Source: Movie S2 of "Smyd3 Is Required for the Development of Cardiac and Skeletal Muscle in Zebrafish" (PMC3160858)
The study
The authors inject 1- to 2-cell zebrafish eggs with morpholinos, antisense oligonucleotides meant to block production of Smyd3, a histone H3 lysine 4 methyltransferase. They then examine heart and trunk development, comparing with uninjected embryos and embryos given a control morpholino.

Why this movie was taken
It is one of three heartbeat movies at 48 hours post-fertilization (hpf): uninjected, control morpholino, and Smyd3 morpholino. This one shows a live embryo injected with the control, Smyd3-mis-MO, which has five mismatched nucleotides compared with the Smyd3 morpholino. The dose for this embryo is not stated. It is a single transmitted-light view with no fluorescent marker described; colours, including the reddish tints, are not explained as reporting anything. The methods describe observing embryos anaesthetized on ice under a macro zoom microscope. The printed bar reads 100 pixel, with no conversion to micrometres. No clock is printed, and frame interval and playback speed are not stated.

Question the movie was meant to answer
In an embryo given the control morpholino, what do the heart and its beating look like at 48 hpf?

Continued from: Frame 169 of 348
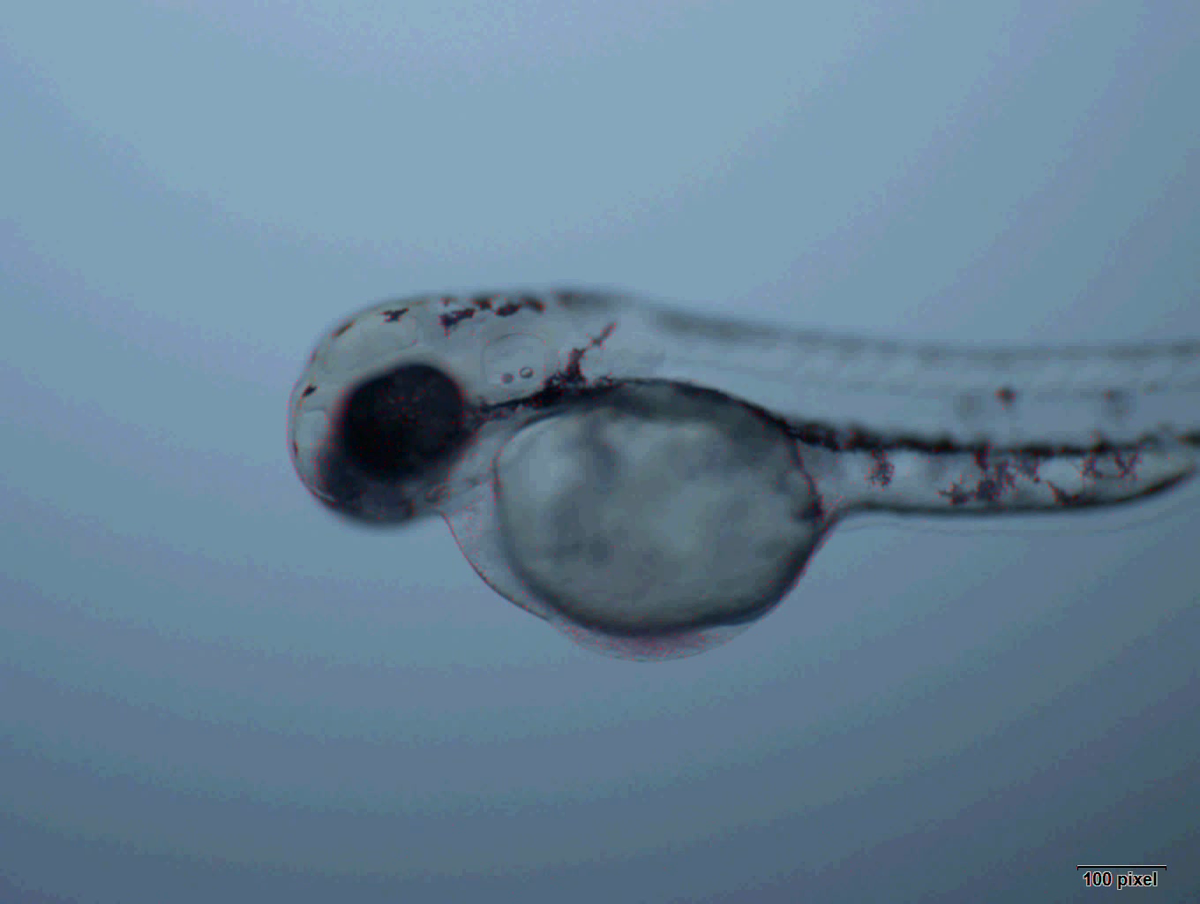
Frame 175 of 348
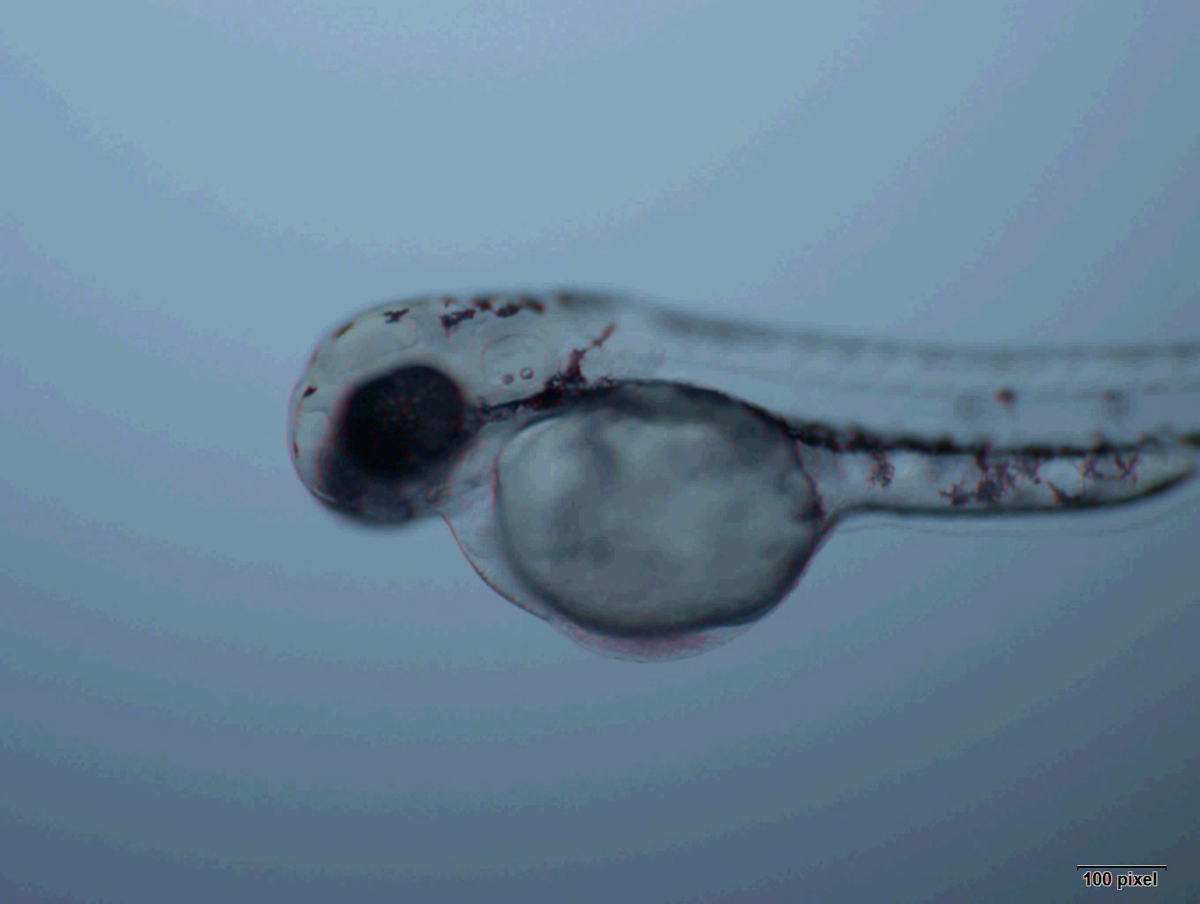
The ventricle empties here, so this interval is mostly ventricular systole. The upper and outer pericardial sac is still tinted at frame 169, loses most of its grey at frame 170 and keeps losing speckle through 175, while a curved outline of the heart appears between the yolk and the outer wall. The eye, otoliths and trunk hold still, so the body is not moving.

The front margin of the yolk looks crisper as this happens. It sharpens at this stage of other beats too, so it belongs to the heartbeat. Probably the atrium is refilling against the yolk as the ventricle empties; the blood leaving is the ventricle's, because the zone that clears lies outward and toward the head.

The blood layer under the yolk keeps its depth and the pericardial wall its curve. The ejected blood leaves toward the gill arches, but no cells can be followed along that path.

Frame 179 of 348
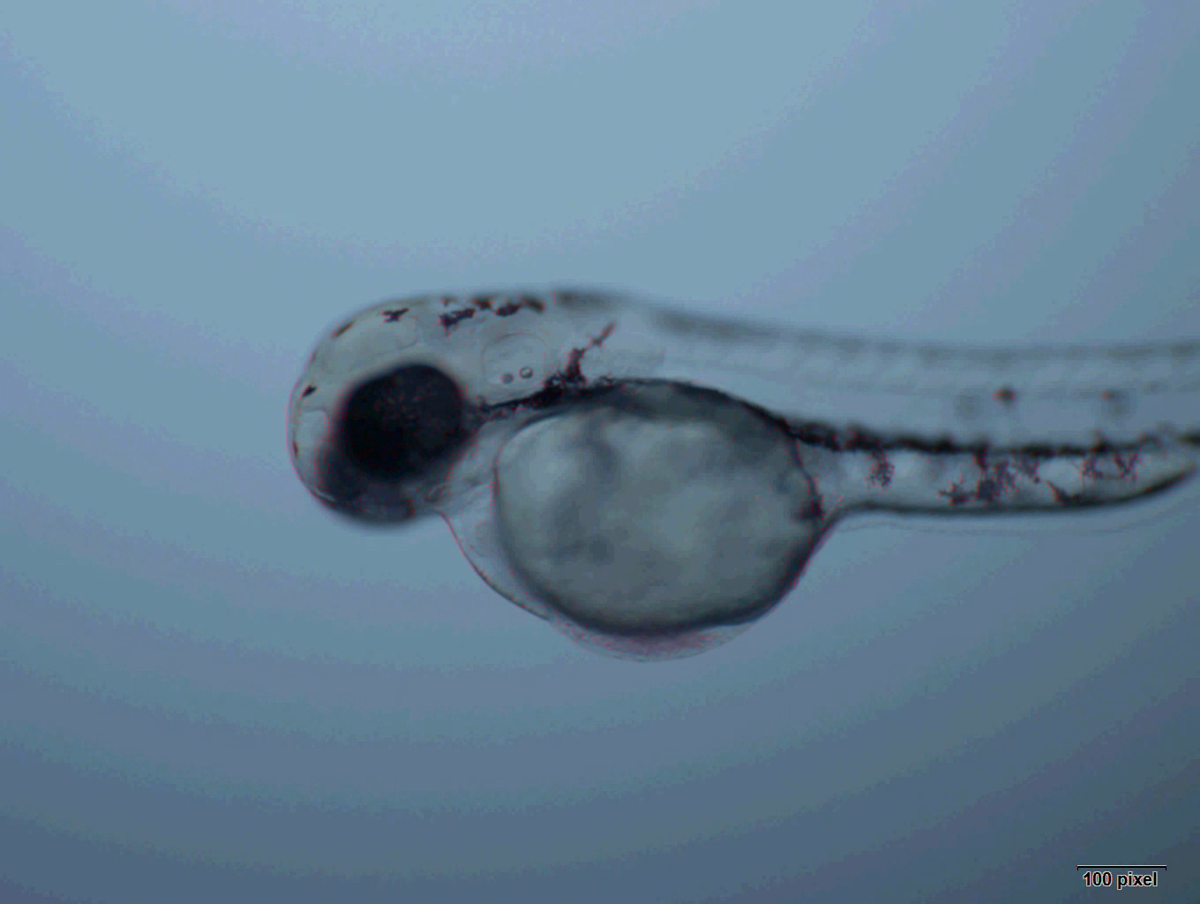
The ventricle reaches the end of its emptying here. The last fine speckle thins from the outer part of the pericardial sac within a frame or so, and the heart's curved lower outline stands clear between the outer wall and the yolk and stays there, drawn inward, while the eye, otoliths and yolk edge hold still. A blood-filled chamber contracting does this: fewer blood cells remain to scatter light and the wall pulls in. The outer position and the continuation from the clearing just before make this ventricular systole.

A rounded grey patch persists inside the outline against the yolk. It is probably the atrium refilling, although thickened ventricular wall seen edge-on could add to it.

The pericardial wall and the blood layer under the yolk keep their shape. A still outer wall does not mean a small stroke, because one chamber refills while the other empties.

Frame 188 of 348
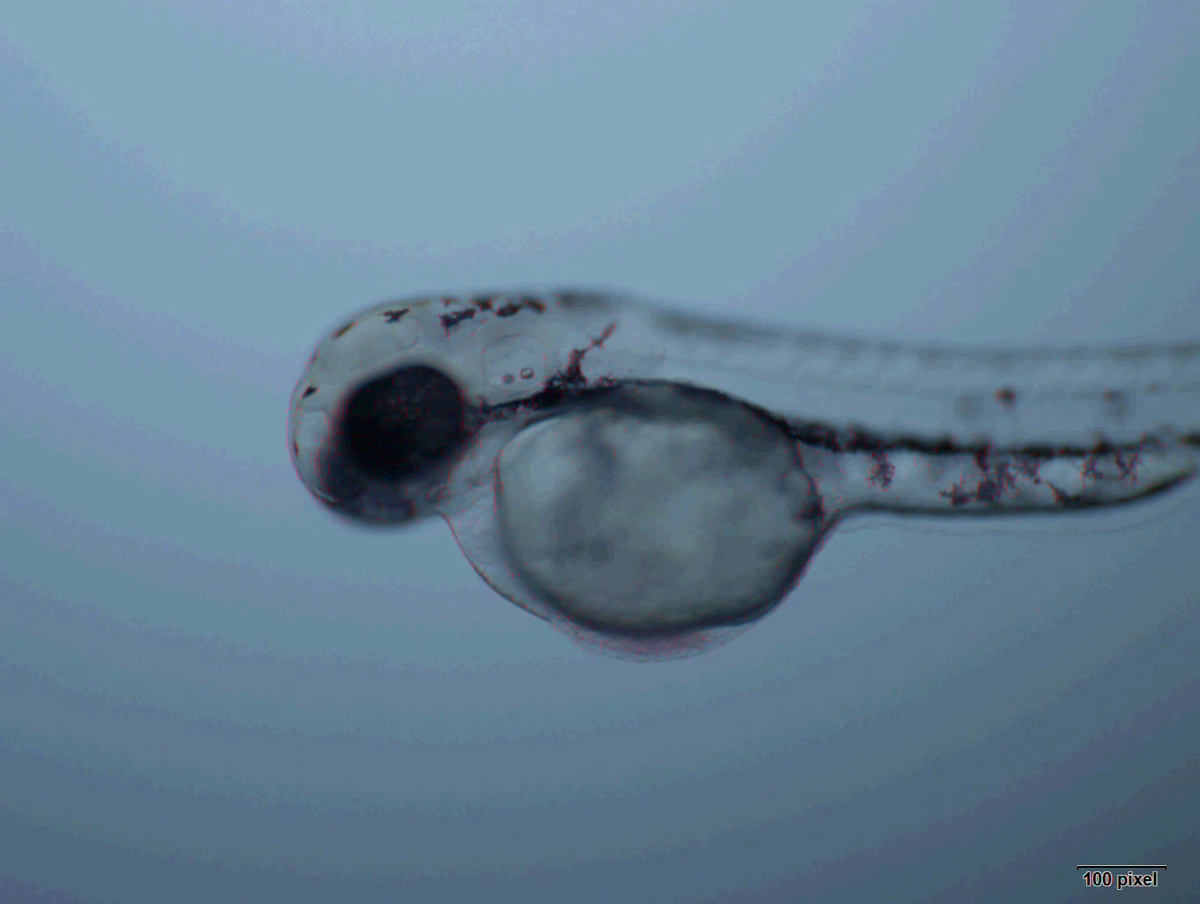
The ventricle fills and empties once here. The outer pericardial sac is clear to about frame 180, greys from 182, is fullest near frames 184 to 186, and has cleared again by 188, while the eye, otoliths and yolk edge hold still. The zone against the yolk pales just as the outer zone darkens, so the atrium has probably contracted and passed its blood on.

This filling is fainter and briefer than its neighbours. The ventricle may have received a little less blood on this beat, but the coarse sampling of each beat could also miss its peak. It comes about 18 frames after the previous filling, slightly longer than usual but with no dropped beat.

The blood layer under the yolk keeps its depth while its grain moves toward the front, where blood enters the atrium. The pericardial wall keeps its shallow curve, with no sign of effusion.

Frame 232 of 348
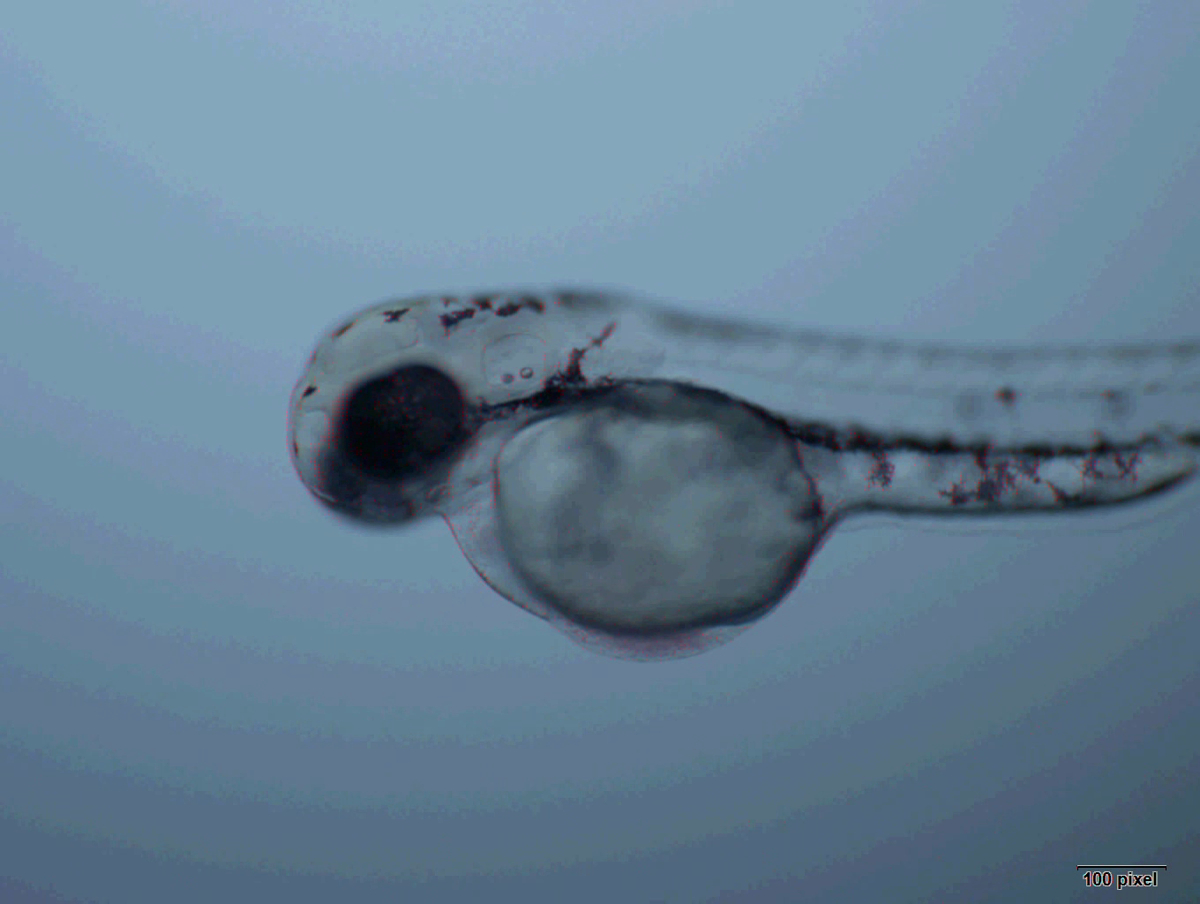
The heart keeps a steady rhythm over this longer interval, with the ventricle filling at about frames 200, 215 and 232. Between fillings the outer pericardial sac is pale, the lower outline of the heart is drawn inward and the grey patch against the yolk, probably the atrium, builds up. The interval ends as the third of these fillings begins. The eye, otoliths and yolk edge stay fixed.

Fillings are 15 to 17 frames apart, as they were at the start of the movie, so the pacemaker is neither slowing nor skipping. Every fading of the atrial patch is paired with a ventricular filling, which suits intact conduction between the chambers.

The blood layer under the yolk keeps its depth and outline while its grain keeps moving toward the heart, so return to the atrium roughly matches what the heart removes. The pericardial wall keeps its shallow curve, with no sign of effusion in this control embryo.

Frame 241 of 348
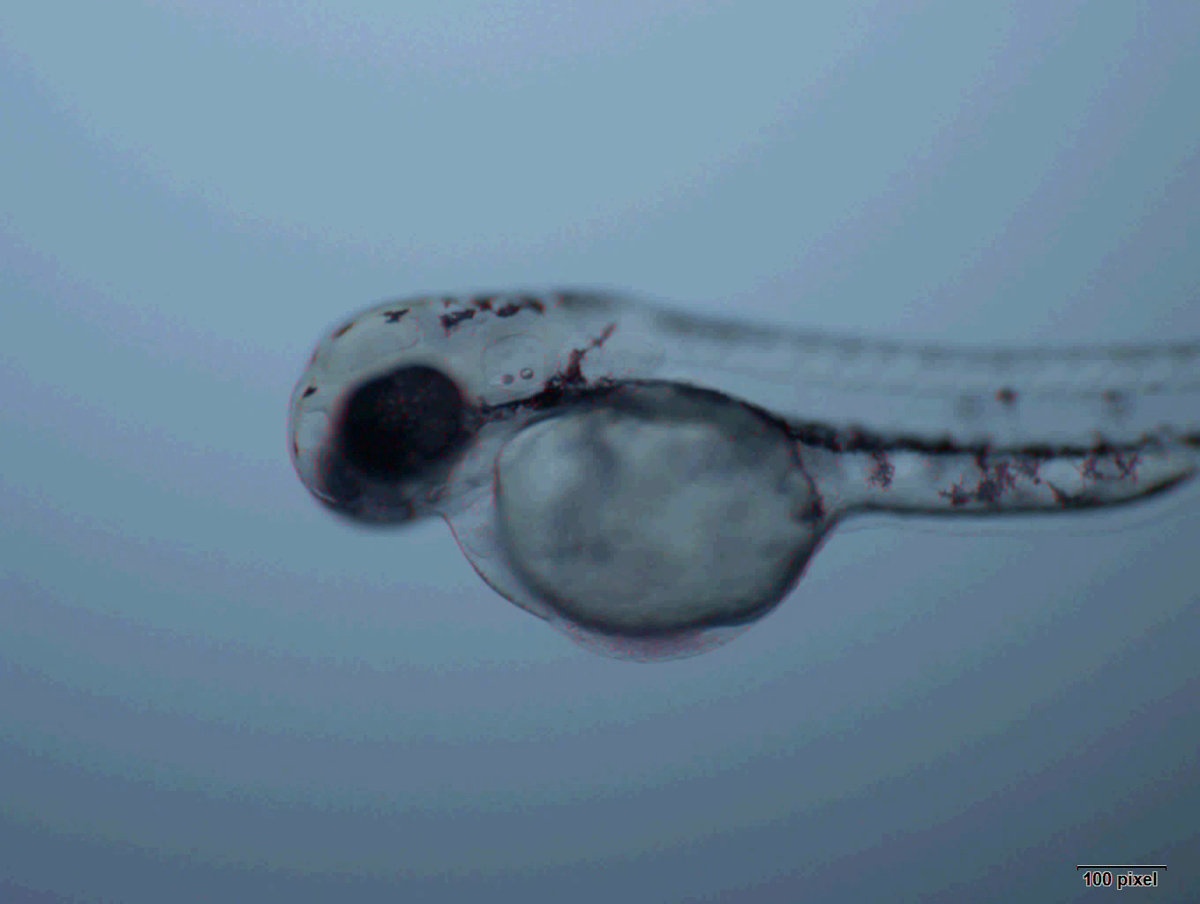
The ventricle empties over this short interval. It is full at frames 233 to 235, and the outer pericardial sac then pales and loses its speckle until it is clear at frame 241, while the eye and yolk edge stay fixed. This is ventricular systole, with the grey patch against the yolk left standing out as the atrium probably refills.

Nine frames cover just over half of this heart's cycle, which has run at 16 to 17 frames per beat. If the movie plays in real time at 30 frames a second, which is not stated, that is about 1.8 beats a second. Other laboratories report about 1.7 a second at 48 hpf (PMC2773122), about 2.1 at 52 hpf (PMC2664803) and faster rates in unanaesthetized embryos (PMC7005164), so such a rate would be ordinary.

The pericardial wall keeps its shallow curve and the blood layer under the yolk keeps its depth, so neither effusion nor pooling is developing.

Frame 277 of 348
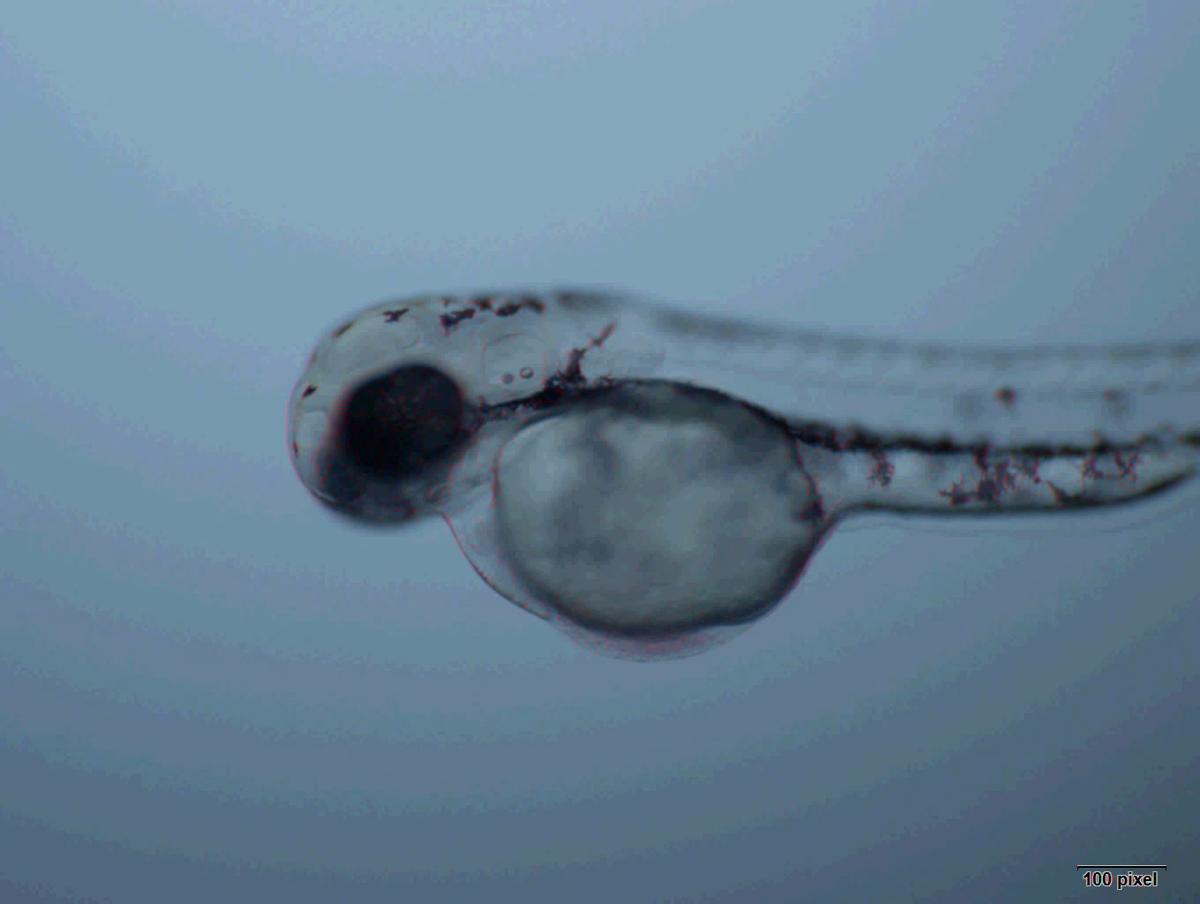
The heart beats twice more, with the ventricle filling at about frames 248 and 265. The outer pericardial sac is clear near frame 259, grey and speckled near 265, and clear again by frame 277, while the eye, otoliths and yolk edge stay fixed. The ventricle is taking in blood, expelling it and waiting for the next atrial contraction.

Similar fine speckle over the pigmented eye shows that the dots themselves are partly an imaging effect, but they do not come and go with the beat there. In the sac they do, together with the darkening and the moving outline of the heart, so blood is the likely cause.

The fillings are 17 frames apart and the one before them came 16 frames earlier, so rhythm is unchanged. The blood layer under the yolk keeps its depth, and the pericardial wall its shallow curve, with no pooling or effusion.

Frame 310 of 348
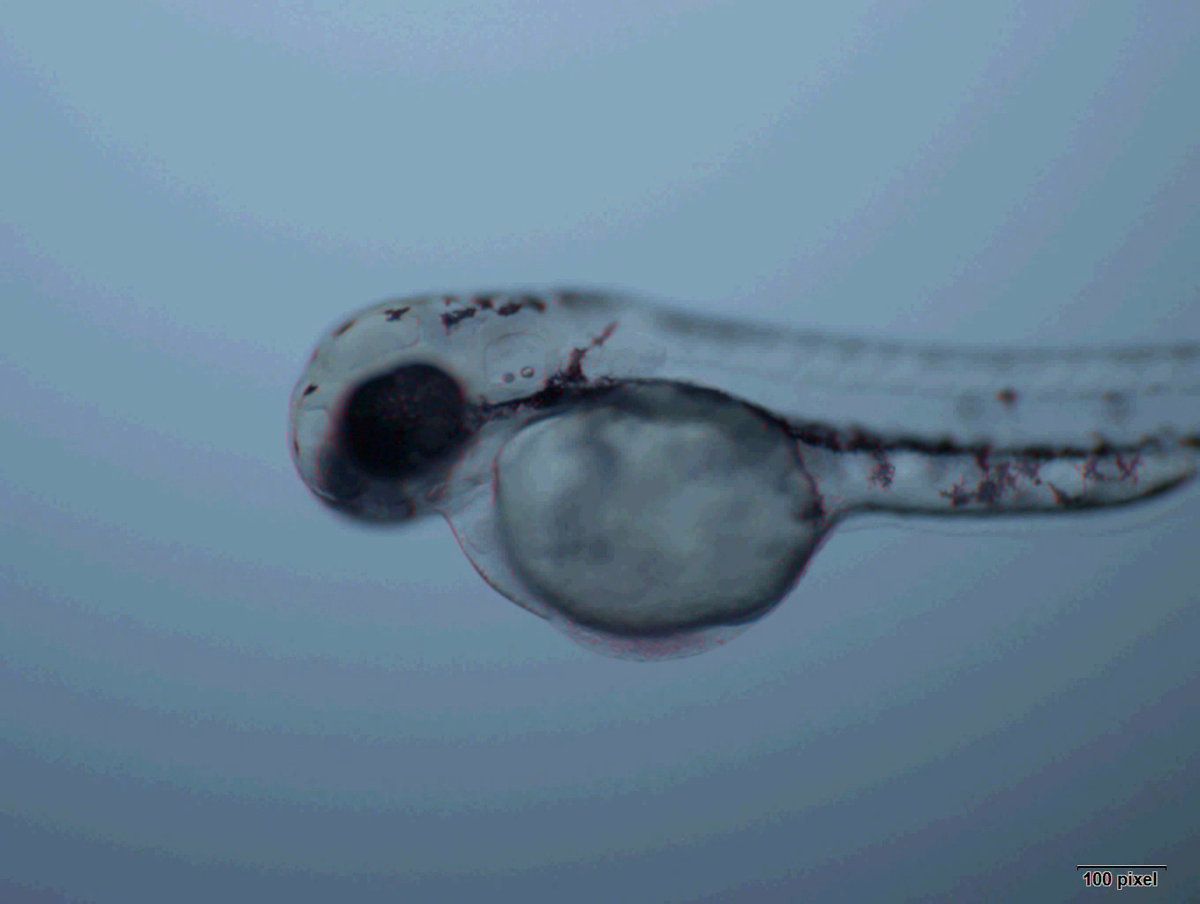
The heart completes two more beats, the ventricle filling at about frames 281 and 298, 17 frames apart. In the upper and outer pericardial sac, blood speckle is present near frame 283, gone by 288, back near 299 and gone again by 310. No filling is hidden between these moments, so they are successive beats. The eye and yolk edge stay fixed.

The grey patch against the yolk, probably the atrium, fades as each filling begins and returns while the ventricle is empty. This alternation, repeated without a failure, is what an atrium and ventricle working in sequence should show. The chambers overlap in this view, so their borders are never fully separate.

The pericardial wall and the blood layer under the yolk keep their shape while the layer's grain moves toward the heart. This control embryo shows no sign of effusion or new pooling.

